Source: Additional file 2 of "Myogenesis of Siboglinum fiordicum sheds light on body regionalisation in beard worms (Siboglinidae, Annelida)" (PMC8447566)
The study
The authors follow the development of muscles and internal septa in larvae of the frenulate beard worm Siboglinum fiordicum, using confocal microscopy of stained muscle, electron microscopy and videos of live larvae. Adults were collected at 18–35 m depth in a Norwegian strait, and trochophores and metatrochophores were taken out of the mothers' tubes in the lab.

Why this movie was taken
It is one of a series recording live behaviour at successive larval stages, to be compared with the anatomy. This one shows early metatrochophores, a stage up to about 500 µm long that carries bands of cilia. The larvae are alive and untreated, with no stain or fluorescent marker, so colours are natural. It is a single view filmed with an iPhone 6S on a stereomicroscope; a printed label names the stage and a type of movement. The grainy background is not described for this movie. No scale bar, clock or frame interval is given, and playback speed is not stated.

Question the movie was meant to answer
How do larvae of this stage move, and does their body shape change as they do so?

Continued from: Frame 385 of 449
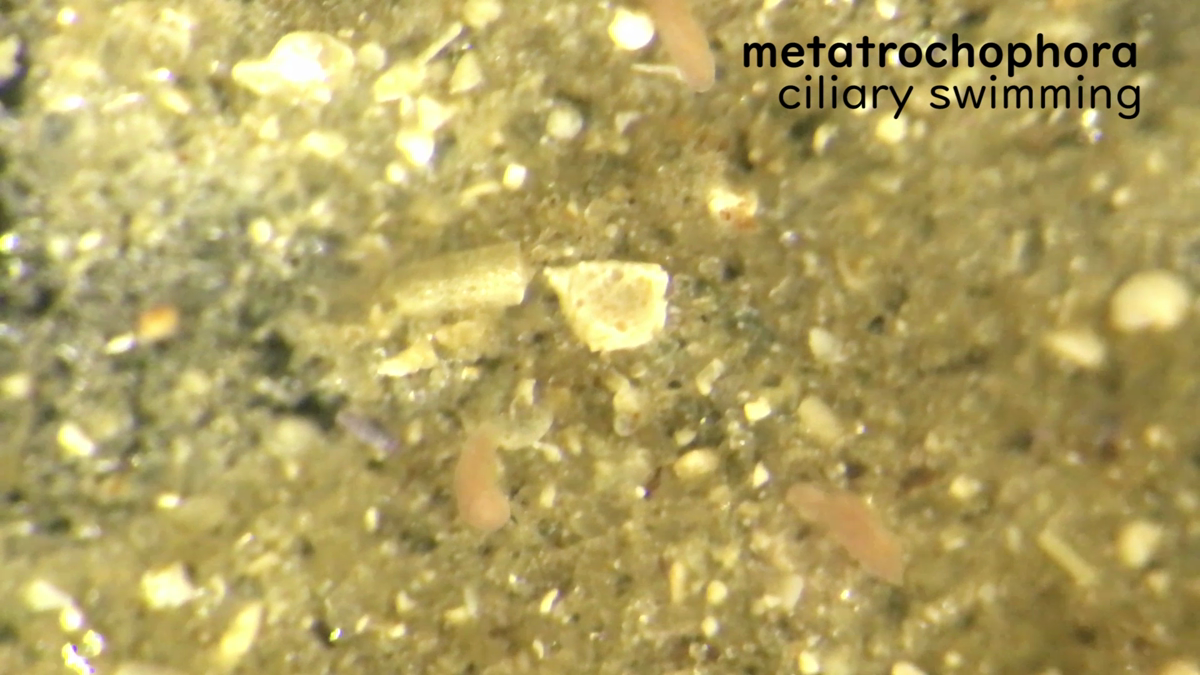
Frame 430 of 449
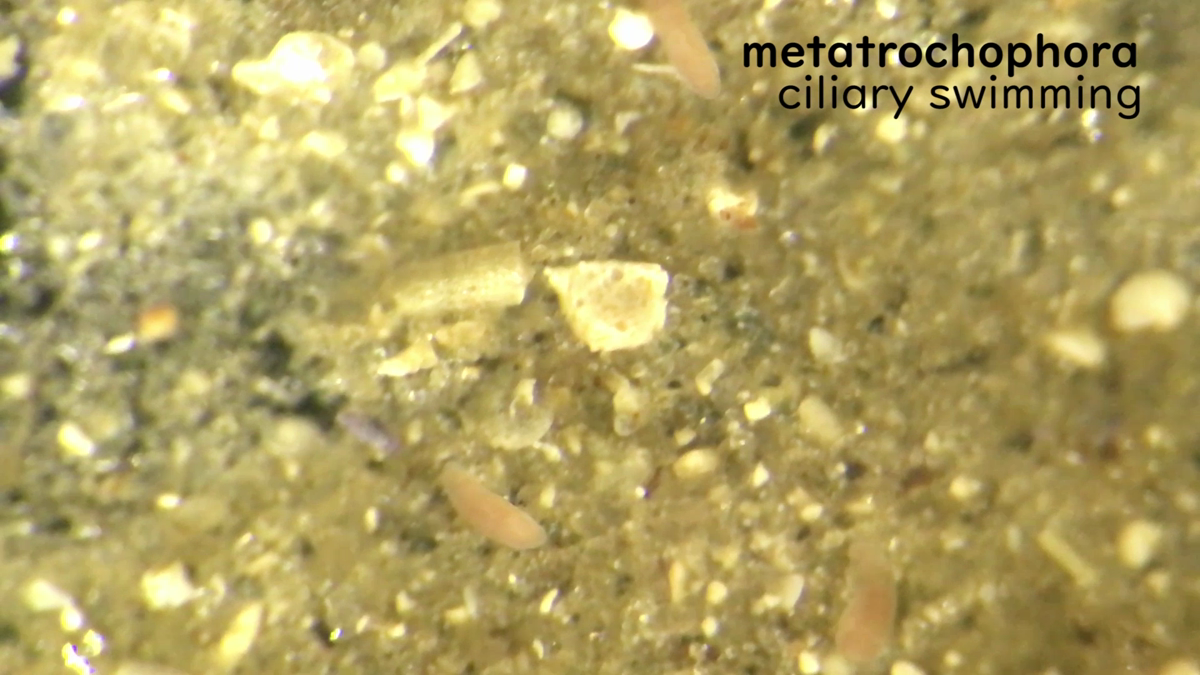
Both central larvae steer by bending while their cilia probably keep pushing. The second larva's dense front swings first and the pale, narrow rear still lies along the old heading, so the trunk arcs, most sharply near the start of that pale section. The rear then follows and the body straightens, about 55–60 degrees off course and half a body length on. One-sided contraction of longitudinal muscle fits, though the blurred rear means tilt may hide some of its length.

The larva near the tube-like fragment turns the opposite way by about 50 degrees, also front first. Its front swings early, until the trunk is bent some 75 degrees near mid-body, and only then does the rear come round, so this is a bending turn and not a rigid pivot. Most of the turn is over by mid-interval, and lengthening continues while turning slows. So strong a bend is hard to produce by tilt or uneven ciliary thrust alone, and muscle is the likelier cause, although return from tilt could still restore some of the length.

The third larva barely advances. These turns match both earlier passes, so they remain replayed evidence.

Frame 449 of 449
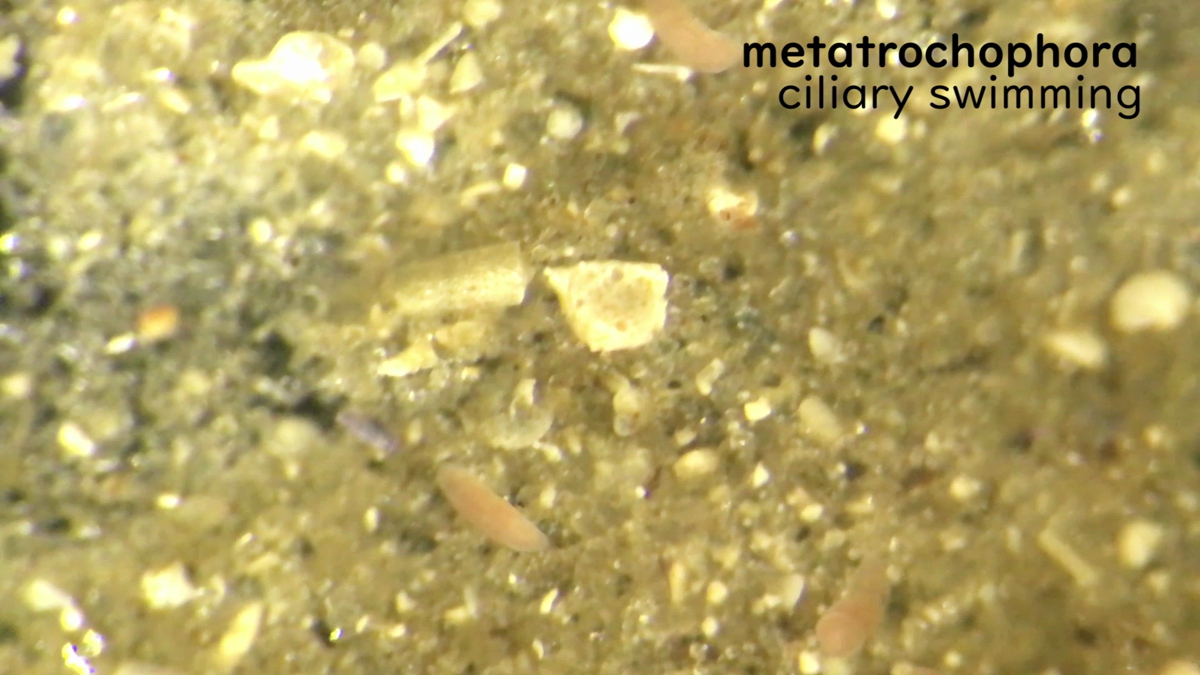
The larvae now turn more than they travel, so their cilia produce little net displacement. The second larva rotates steadily by roughly 20–25 degrees, its dense front sweeping about twice as far as its pale rear shifts the opposite way. The pivot thus lies behind mid-body, as uneven thrust from cilia near the front might produce, though slight muscular bending could contribute. The larva near the tube-like fragment holds its place and ends straighter, slimmer and a few percent longer, fitting muscle relaxation or a return from tilt. The third larva bends: the outer half of its visible body swings by about 30 degrees while the part at the edge of view keeps its direction. A further pinkish body, possibly another larva, enters at the edge near the second larva.

This matches both earlier passes, so the movie supports just one bout in three clearly seen animals. In it, early metatrochophores glide with nearly constant shape, probably on cilia too fine to resolve, while each of the three also bends at some point. Bending probably reflects working longitudinal muscle; true shortening remains unproven because tilt could mimic it.

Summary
Early metatrochophores probably swim on coordinated cilia, which push water backward and need no change in body shape. Longitudinal muscle probably adds bending. With no clock, times are frame numbers.

In frames 91–124, two larvae glided along their own axes past fixed sediment grains, their ends advancing together, so no muscular shorten-and-stretch cycle drove them. Shifting core patterns in one suggested slow rolling. A blurred patch, probably a fourth larva above the focal plane, drifted the other way and faded by about frame 120. From about frame 112 the larva by the tube-like fragment slowed, and by 145 it had curved and lost about a fifth of its visible length. The other kept gliding.

In frames 145–190 both larvae turned by bending, front first and in opposite senses. The gliding larva arced and turned about 55–60 degrees. The slowed one bent into an L of about 75 degrees, then its rear followed, leaving it nearly straight about 50 degrees off its old heading. By 210 both were reorienting more than travelling, and the third larva had bent its visible end by about 30 degrees.

Frames 211–330 and 331–449 replay this bout frame for frame, so the evidence is one bout in three clearly seen animals, one of them partly out of view.

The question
The movie answers partly. Larvae of this stage travel by smooth, head-on gliding with almost constant shape (frames 91–124, repeated at 211–244 and 331–364). This fits the label's "ciliary swimming", although the cilia are never resolved, so ciliary propulsion is inferred. Trochophores, in which the study's clip caption reports no muscle fibres, also swim, so muscle is not needed for that.

Body shape does change, mainly around turns and slowing. All three larvae bend (two at 145–190, the third at about 195–210, with repeats), which is the clearer change and probably muscular. In *Platynereis*, larvae similarly seem to turn by contracting longitudinal muscles while swimming with cilia (PMC4059887). The slowed larva's partly reversible loss of length (124–190) remains after following its curved midline, but it narrowed instead of widening, and a trochophore in the companion clip loses over a third of its visible length as it tilts. Contraction and tilt cannot be separated from one view, and the replays add no independent animals or bouts.

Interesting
1. The bend sits in different places: near the start of the pale, narrow rear in the gliding larva, near mid-body in the slowed one (frames 145–165). Yolk-poor regions may flex more easily, or muscle may differ along the body; in late metatrochophores the study's clip caption places bending at the posterior trunk, where only longitudinal muscles lie. Confidence is low to moderate: two animals, with blurred rears. Test by tracking midline curvature in many larvae, then staining the same animals for muscle.

2. One larva slowed before it curved, while its neighbour swam on (frames 112–145). It may have reduced ciliary beating before contracting muscle, perhaps under nervous control: in *Platynereis*, cholinergic neurons drive ciliary arrests and serotonin opposes them (PMC5531833). The order is fairly clear, but the cause is uncertain, since bottom drag could slow it. Test with high-speed imaging of cilia and particle flow in open water, with and without muscle relaxants or serotonin.

3. A paler section at the front met denser trunk and travelled with the gliding larva (frames 91–118, repeated at 331–341); a similar pale front shows in the slowed larva (140–172). It could mark uneven yolk or a developing body-region boundary. Confidence is low. Test by sectioning or staining yolk, muscle and septa in filmed larvae.

